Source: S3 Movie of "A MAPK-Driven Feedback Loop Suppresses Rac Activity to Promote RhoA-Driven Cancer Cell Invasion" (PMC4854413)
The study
The authors build a Boolean (ON/OFF) model of signalling from the EGF receptor to the GTPases Rac1 and RhoA at the front of migrating cancer cells, and test its predictions in cultured human carcinoma cells using inhibitors and siRNA.

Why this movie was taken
It is part of the 2D scratch-wound tests. H1299 human non-small cell lung cancer cells stably expressing mutant p53 (273H) were grown to confluence, scratched with a pipette tip and filmed. Both panels are treated with the MEK1/2 inhibitor PD184352 (1 µM, added about 1 h before imaging). Left: control siRNA. Right: siRNA against Eps8, a component of the Sos1-Eps8-Abi1 complex, which can activate Rac. Transmitted light, 20x phase objective; no fluorescent marker. At the start the cell sheet is at the left of each panel and the cell-free scratch at the right. One frame every 10 min, printed clock 0 to 590 min. No scale bar is visible.

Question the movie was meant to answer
With MEK inhibited, how do cells move into the scratch and what do their leading edges look like, with control or Eps8 siRNA?

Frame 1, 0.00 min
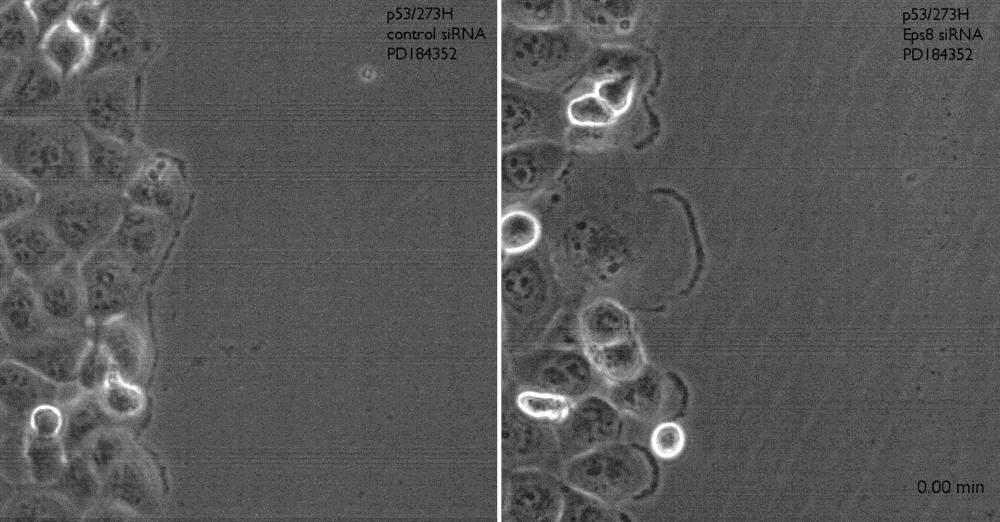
These H1299 carcinoma cells have lost neighbours on one side, and the edge cells are already spreading into the free space. Normally, EGF receptor signalling feeds Rac1, which drives branched actin assembly through WAVE and Arp2/3 into broad, flat lamellipodia, while RhoA promotes actomyosin contraction; migration depends on their balance. Mutant p53 tilts it: increased recycling of EGFR and integrin activates Akt and RacGAP1, which represses Rac1 and favours RhoA, and cells scatter (PMC9231559). Here MEK1/2, and so ERK activation, should be inhibited in both populations. Removing Eps8 then asks whether protrusion under MEK inhibition needs the Sos1-Eps8-Abi1 route to Rac. No marker reports Rac1, RhoA or Eps8 level, so only cell shape and movement can be read.

About an hour into the drug, both sheets have lamellipodia: thin lamellae end in phase-dense rims, probably thickened or ruffling, actin-rich margins. In the control, neighbouring cells share a nearly continuous, shallow front. With Eps8 siRNA, the rims are separate arcs on individual cells, the largest fronting a very large, flat cell with a wide, organelle-poor lamella. That cell may be an outlier, so one frame cannot assign the difference to Eps8. Eps8 depletion has evidently not abolished protrusion at this point. Bright, rounded cells in both sheets are weakly attached, mitotic or dying; the closely paired cells beneath the large one may be sisters, but both already have interphase-looking nuclei.

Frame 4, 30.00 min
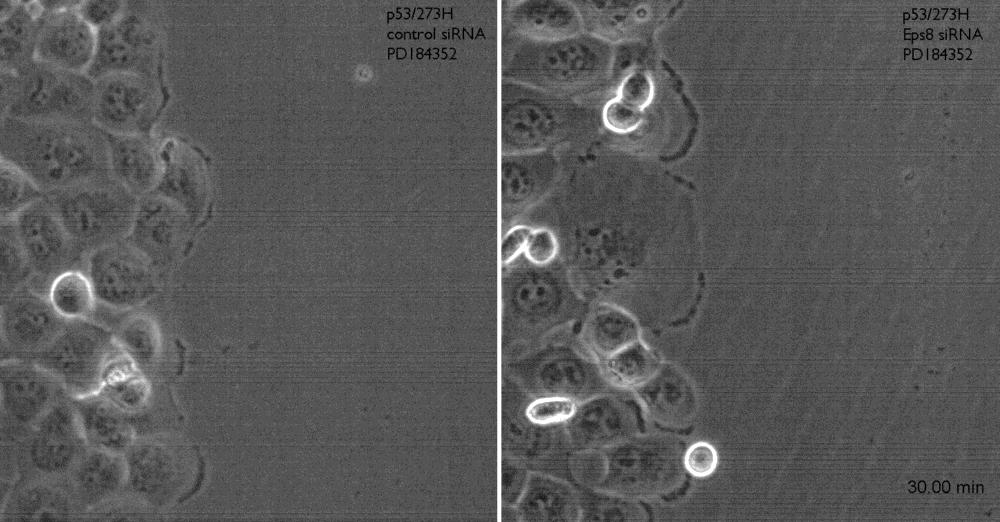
Edge cells in both sheets are renewing their protrusions locally, with modest, uneven advance. With Eps8 siRNA, the uppermost edge cell pushes its rim clearly outward, so Rac-type protrusion probably continues, through residual Eps8 or another activator such as Tiam1 or Vav2. The giant cell hardly moves: its single rim breaks at the middle, leaving segments on its flanks, while the lamella boundary stays put. Actin assembly or ruffling has probably faded there without retraction, implying that adhesions still hold the lamella.

In the control, one edge cell extends a broad lamellipodium as the shared rim breaks into separate arcs, so the earlier continuous-versus-separate contrast was not stable.

Cells are also cycling: a control cell behind the front rounds up, probably for mitosis. In the Eps8 siRNA sheet, a rounded cell becomes a two-lobed pair between 20 and 30 min, probably in cytokinesis, although the field border cuts it. The closely paired cells beneath the giant cell keep interphase nuclei and a tight shared border, with little change.

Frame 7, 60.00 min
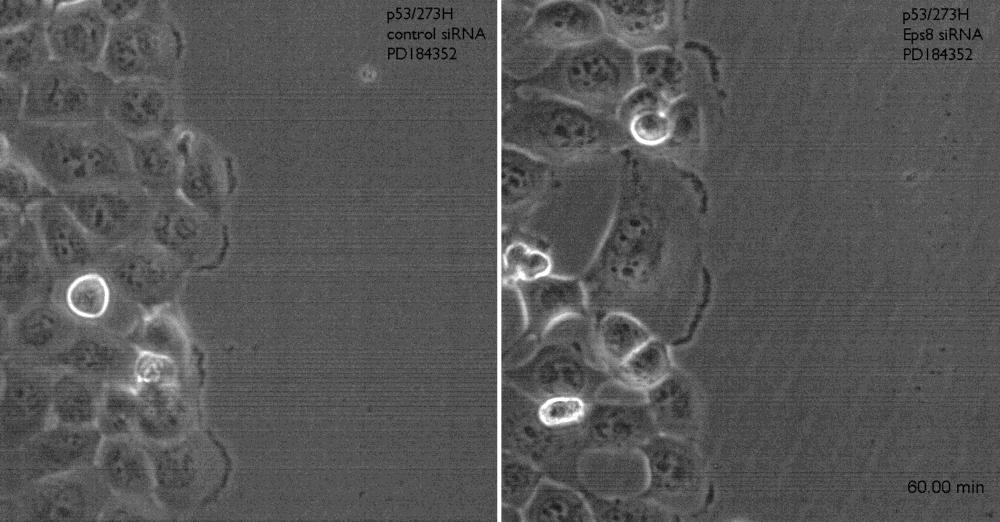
With Eps8 siRNA, the giant cell completes the rear half of a migration step: its nuclear region shifts toward the scratch, then between 40 and 60 min its rear lets go, leaving a cell-free gap and, by 60 min, a sharp concave rear. Such a quick recoil suggests RhoA-ROCK-myosin tension overcoming rear adhesions and junctions, though no marker shows this. A smaller neighbour beside the gap also draws in from its contacts, through the same loss of attachment or early mitotic rounding. The giant cell's front advances only slightly: the rims nearly vanish at 50 min, then return as longer arcs, so protrusion is intermittent. The cell above pushes out until 50 min, then partly withdraws. The giant cell's nuclear region is very large, with two clusters of dark nucleoli, so it is binucleate or has one lobed, probably polyploid nucleus.

Control edge cells advance modestly with little gap opening, but one outlier cannot pin this difference on Eps8.

The control rounded cell has not divided. The border pair is now irregular and multilobed, so blebbing or death weakens my cytokinesis reading. A loose round cell drifts off the Eps8 siRNA edge.

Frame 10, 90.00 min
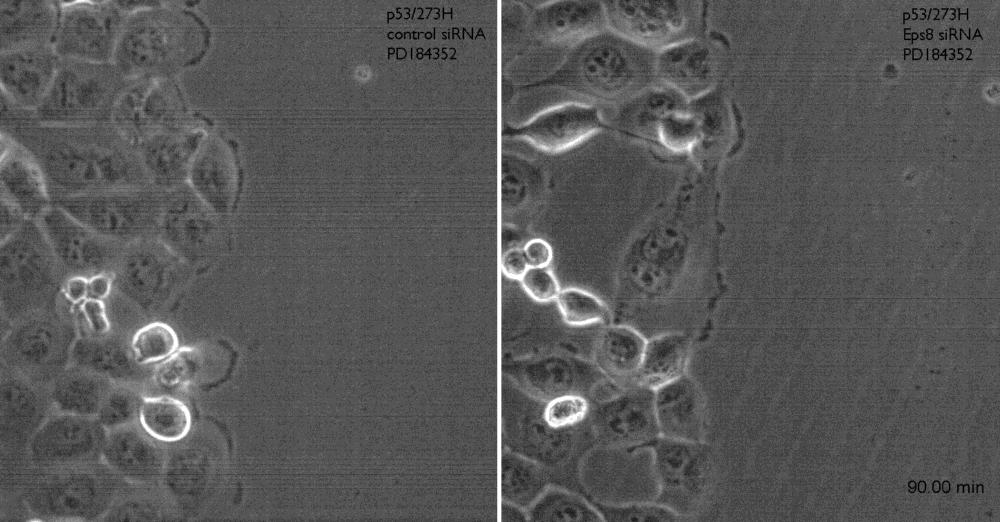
Mitosis now reshapes both sheets alongside crawling. The control cell that rounded earlier splits into three bodies by 70 min, still three at 90: probably a tripolar division, common in p53-mutant cancer cells with extra centrosomes, though blebbing death is possible. Two more control cells near the edge round up, one only between 80 and 90 min.

With Eps8 siRNA, the small neighbour beside the gap shows a dark bar, probably a metaphase plate, at 80 min and is two bodies by 90, so its drawing in was probably mitotic rounding. The border pair's return to two smooth lobes restores cytokinesis as its likelier reading.

The giant cell's nuclear region moves forward further than its front. Its rim fragments, becomes nearly continuous at 80 min, then thins, so Rac-type protrusion still pulses. The cell above the gap abruptly narrows, trailing a thin strand, through contraction or early rounding. Both fronts gain modestly.

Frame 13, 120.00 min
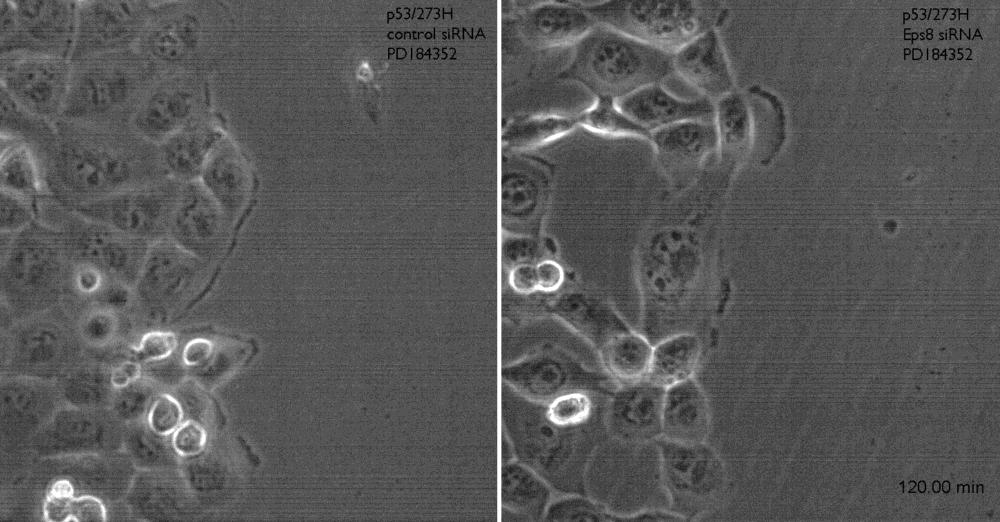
Most of the sudden shape changes prove to be division followed by respreading, which returns cells to the migrating sheet. With Eps8 siRNA, the narrowed cell above the gap shows parallel dark bars, probably chromosomes in late metaphase or anaphase, at 100 min, becomes two joined spheres at 110, and its daughters stretch flat by 120. Its narrowing was therefore early mitotic rounding, and the strand probably a retraction fibre. The smaller neighbour's daughters also flatten along the gap, so rebuilding adhesions does not visibly require normal Eps8.

Above the giant cell, one edge cell drives a broad, thick-rimmed lamellipodium well into the scratch, the largest advance here. The giant cell's rim instead dwindles to short segments while its nuclear region keeps moving forward, so Rac-type activity is probably controlled cell by cell.

In the control, several neighbours rebuild a long, nearly shared rim and advance modestly. Both rounded cells near its edge divide: the upper is two-lobed by 110 min, and the lower becomes two spheres by 120. The three-body group loses most of its bright outline and flattens as three bodies, favouring tripolar division and respreading over death, though not conclusively.

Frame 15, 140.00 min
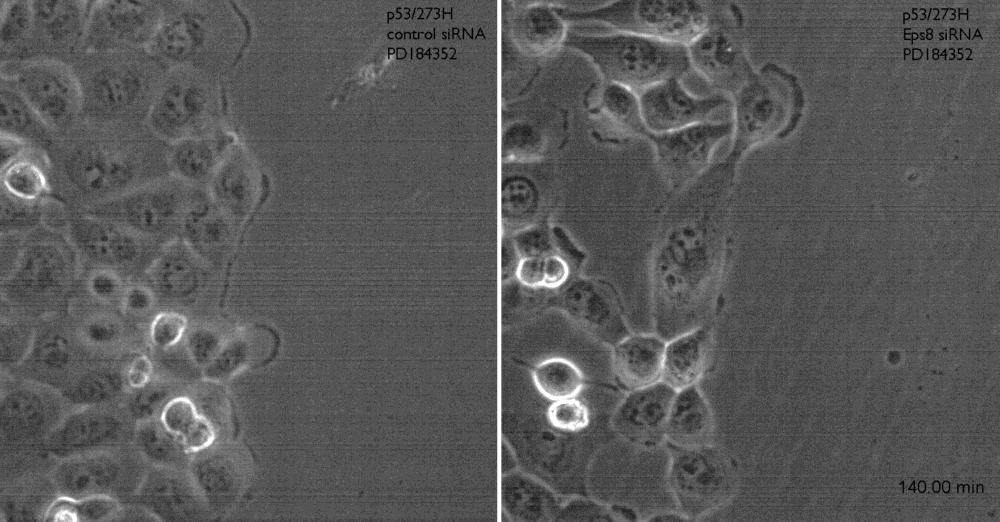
Free space acts as a migration cue on both sides of the Eps8 siRNA sheet: cells bordering the internal gap now extend dark-rimmed lamellipodia into it, including the recently divided cell above. Loss of contact probably permits local Rac activation and Arp2/3-driven actin assembly there, with residual Eps8 or other Rac activators as possible sources. The daughters above the gap pull apart, a thin strand linking them at 130 min but not at 140, consistent with bridge breakage or abscission.

The leading upper cell completes a step as its nucleus follows its lamella forward while the rim persists. The giant cell's front stalls and narrows between its neighbours, its rim reduced to specks although its nuclear region still shifts slightly forward.

In the control, the long shared rim thins, but a lower edge cell builds a rounded lamellipodium, so advance becomes more local. Some rounded cells respread nearby. One cell in each sheet newly rounds up by 140 min, probably for mitosis; the Eps8 siRNA cell retains retraction fibres.

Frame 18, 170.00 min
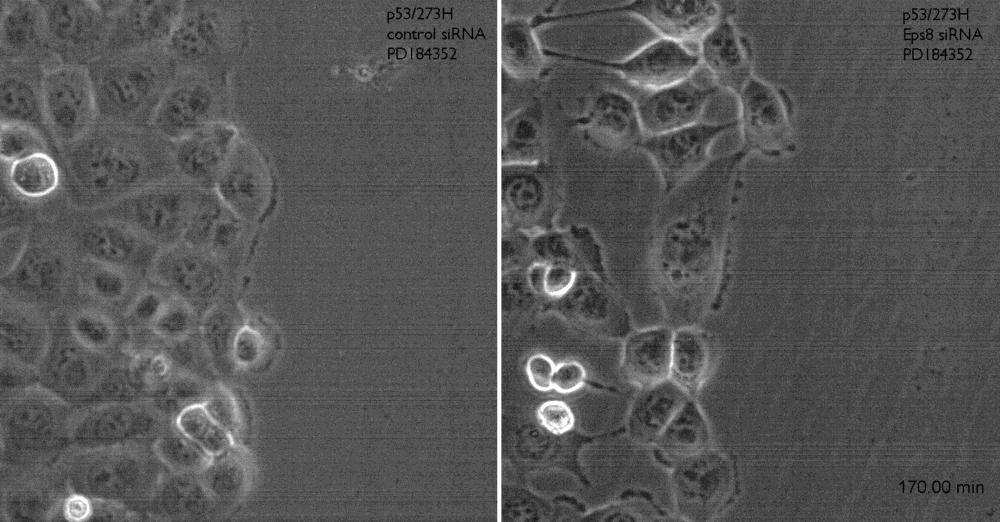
Protrusion in both sheets is pulsing faster than it advances. With Eps8 siRNA, the leading upper cell's rim shrinks at 150 min, broadens at 160, then contracts with its lamella by 170. The giant cell rebuilds a long, broken rim with little net gain, while the edge cell below it makes a short-lived lamellipodium at 150 min. Actin assembly therefore still restarts repeatedly, probably without adhesions stabilising each extension.

Behind the leading cells, long thin tails and a widening gap suggest that contractile bodies are pulling against rear attachments. One upper cell loses its gap-facing rim, but another cell bordering the gap keeps a thick one.

The rounded Eps8 siRNA cell enters anaphase at 150 min and becomes two daughters by 160, confirming mitosis. In the border pair, one lobe respreads before the other, further supporting division.

Control edge cells partly rebuild their shared rim and advance slightly. One lower edge cell abruptly rounds within a surrounding lamella, probably for mitosis.

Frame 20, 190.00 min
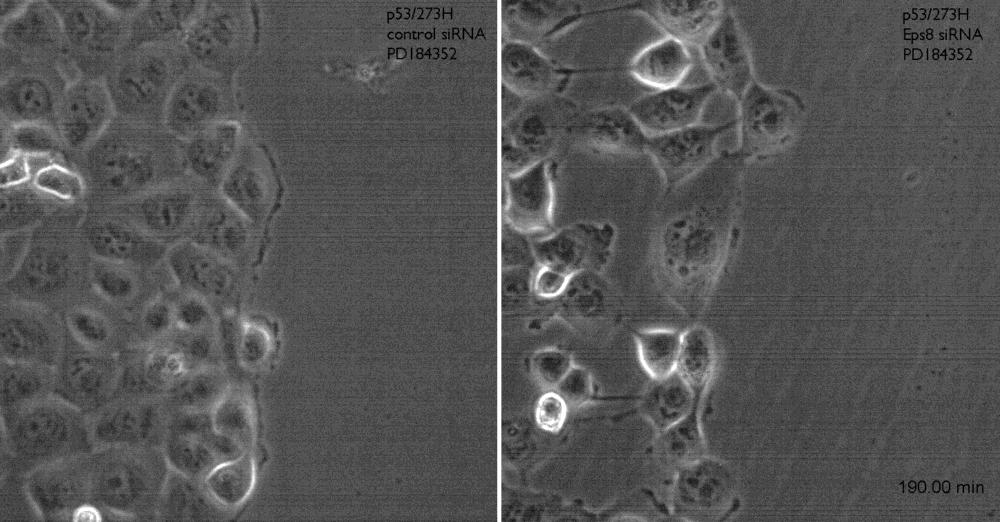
Cell tension and division now reshape the sheets more than net advance does. With Eps8 siRNA, the leading upper cell reverses its contraction: it re-extends a rounded lamella with a thick rim at 180 min, which is thinner but still forward at 190, so its Rac-type protrusion is cycling rather than lost. The giant cell's rim meanwhile dwindles to a short segment.

Beneath it, one of the paired cells contracts by 180 min, its concave edges held at sharp corners. This suggests myosin tension between remaining adhesions, although early mitotic rounding is possible. A gap-border cell pulls in just as abruptly by 190, and the tailed upper cell rounds up, probably for mitosis. The latest daughters respread, but a thin tether still links them to the edge group.

Control fronts keep a long rim with little gain, while two cells divide and respread. The control edge cell that rounded within its lamella dims and shows a dark rim without dividing, weakening my mitosis reading; partial contraction and respreading fits better.

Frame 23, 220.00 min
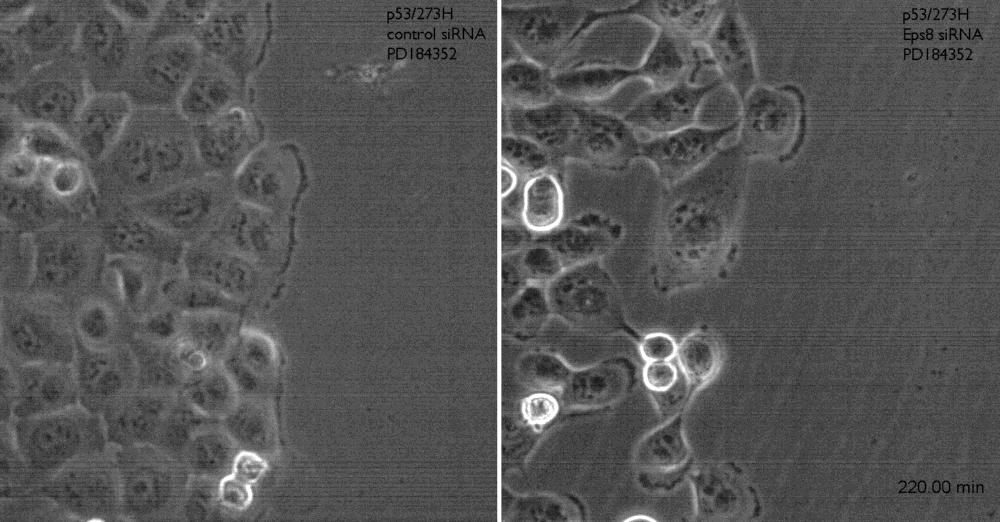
The two sheets now differ more in cohesion than in ability to protrude. With Eps8 siRNA, the giant cell withdraws its lower tip from the edge cells below between 200 and 220 min, opening the internal gap to the scratch. Its blunted end has dark corners, suggesting contraction against remaining adhesions. The leading upper cell keeps a thick rim that shifts around its front, with little net gain, so actin assembly is probably being redirected rather than lost. Below, the recent daughters lose their visible tether and one extends a lamellipodium into the gap.

In the control, neighbouring cells push a long, nearly continuous rim outward, and the lower front also advances.

Division remains common in both. The contracted cell beneath the giant cell splits by 210 min, so its concave shape was mitotic rounding, not simply myosin tension as I suggested. The rounded upper cell divides by 200 and its daughters stretch flat; the contracted gap-border cell elongates with parallel bars, probably in anaphase. A control edge cell divides by 220.

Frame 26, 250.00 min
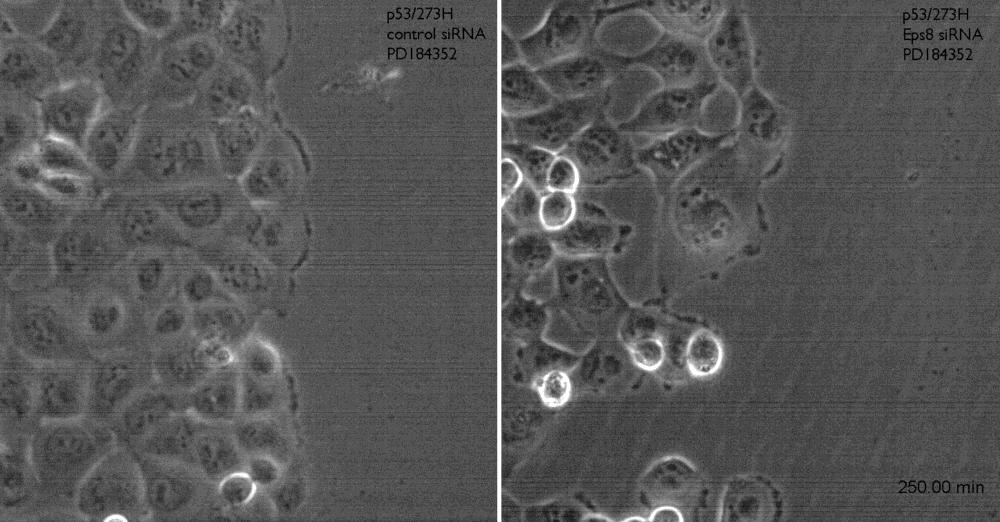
With Eps8 siRNA, the edge loses one connection and probably regains another. The lower edge cell pulls away from the group containing the recent daughters: their shared bridge narrows, becomes a thread by 240 min and is gone at 250, leaving a wide opening. Actomyosin tension probably stretched a weak junction until it failed. The giant cell meanwhile stops withdrawing and spreads forward and down behind new rim segments, while the group below extends a dark-rimmed lamellipodium toward it. Their margins now nearly or actually touch, closing the internal gap again. The leading upper cell loses most of its thick rim and pulls back, so the local lead shifts.

The gap-border cell completes division by 230 min, supporting anaphase; of the lower daughters, the upper spreads first. Their edge neighbour rounds up, probably for mitosis, while a persistently bright, blebbing cell may be dying.

Control cells stay cohesive and advance modestly, although their rim breaks into arcs; one daughter of the dividing edge cell respreads.

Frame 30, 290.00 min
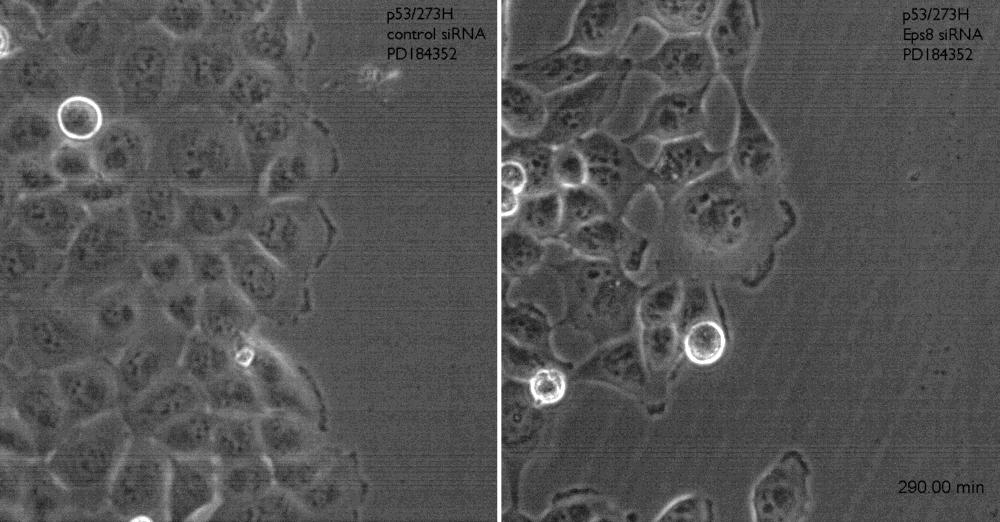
Both edges now make net progress, but they do it differently. Control cells advance together: a nearly continuous rim at 260 min splits into arcs as neighbours spread outward, and the lowest edge cells extend furthest. Intact junctions probably keep individual protrusive pulses in step. The divided control edge cell's second daughter respreads, while another cell behind the front rounds up, probably for mitosis.

With Eps8 siRNA, the giant cell stabilises protrusion, its fragments becoming thick front arcs with real forward gain. Combined with a thick-rimmed lobe from a gap-border cell, this shrinks the internal gap to a pocket. Its upper neighbour has lost its lead: it slides down alongside, drawing out a long thin tail. Below, one cell narrows to a rim-tipped point, and a separate cell elongates into the scratch. Protrusion therefore persists, but cohesion and direction remain uneven.

The paired daughters respread, the upper gap-border one last. Their round neighbour has stayed spherical for 40 min, so mitosis is likely but unconfirmed.

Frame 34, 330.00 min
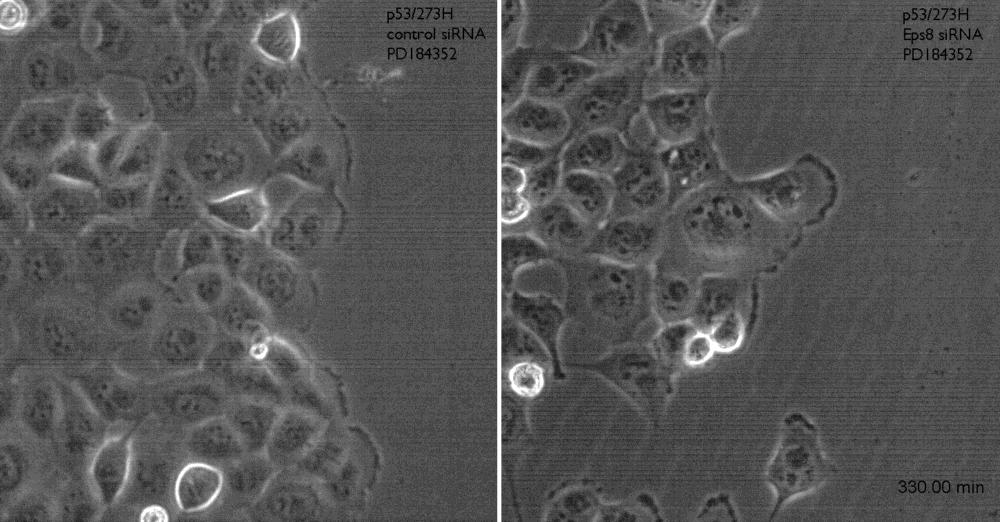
With Eps8 siRNA, the edge regains a leader once a cell frees its rear. The upper neighbour's long tail thins, then releases between 310 and 320 min, leaving a smooth concave edge; by 330 the cell has turned outward beside the giant cell, with a broad, thick-rimmed lamella well into the scratch. Rear release probably relieved the tension holding it back, letting Rac-type actin assembly produce real advance. The giant cell's front arcs meanwhile break up, re-form at 310, then dwindle, but the internal pocket seals as neighbours close around it. The separate lower cell tapers behind a rim directed mostly along the scratch, so it protrudes without clear outward progress.

The round cell becomes two spheres by 310, confirming mitosis; they remain rounded.

Control cells advance modestly together behind long rims. The round cell behind their front divides by 300 and its daughters flatten by 330. Several others contract or round up, some angularly, probably entering mitosis.

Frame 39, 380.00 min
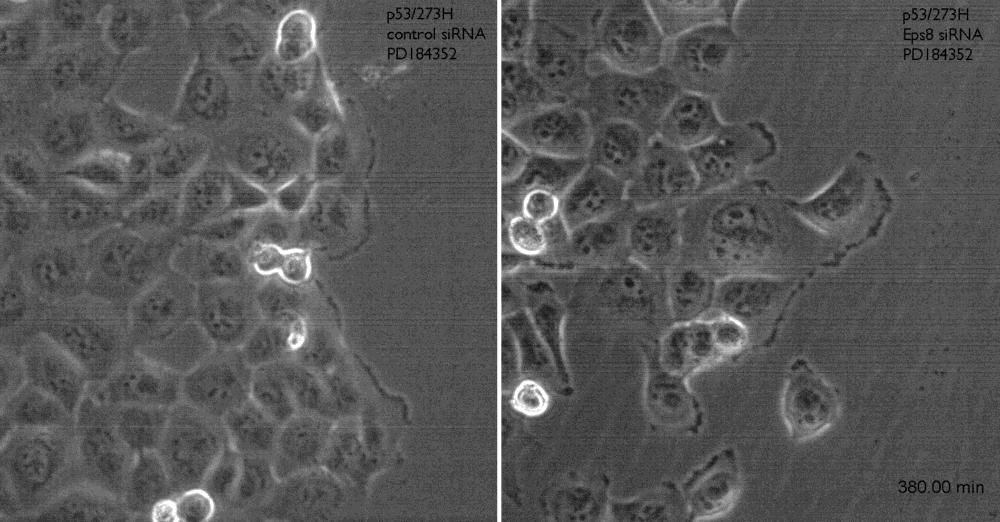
Loss of contact again seems to trigger protrusion in the Eps8 siRNA sheet. The leader keeps advancing behind a broad, rimmed lamella, with a concave rear still tethered near the giant cell. Along the edge freed by its tail release, a cell behind it has grown a thick-rimmed lamellipodium since about 350 min. The giant cell's broken arcs become a long front that gains ground, so Rac-type assembly is now more sustained. Below, another cell's rear thread thins, then snaps by 370 min, and the cell turns outward, probably as tension is released. The isolated cell retracts its tail by 340 min and crawls along the scratch, later losing most of its rim.

Control neighbours also gain ground together. One edge cell withdraws its lamella by 350 min, rounds and divides by 380, notching the front while rims beside it persist. The earlier angular and rounded control cells divide by 340–360 min, confirming mitosis. Most daughters separate, but the uppermost pair, two lobes at 340, presses into one waisted body by 370 and an almost smooth oval by 380: tight daughter contact or a regressing furrow. Division therefore interrupts protrusion locally without stopping the sheet.

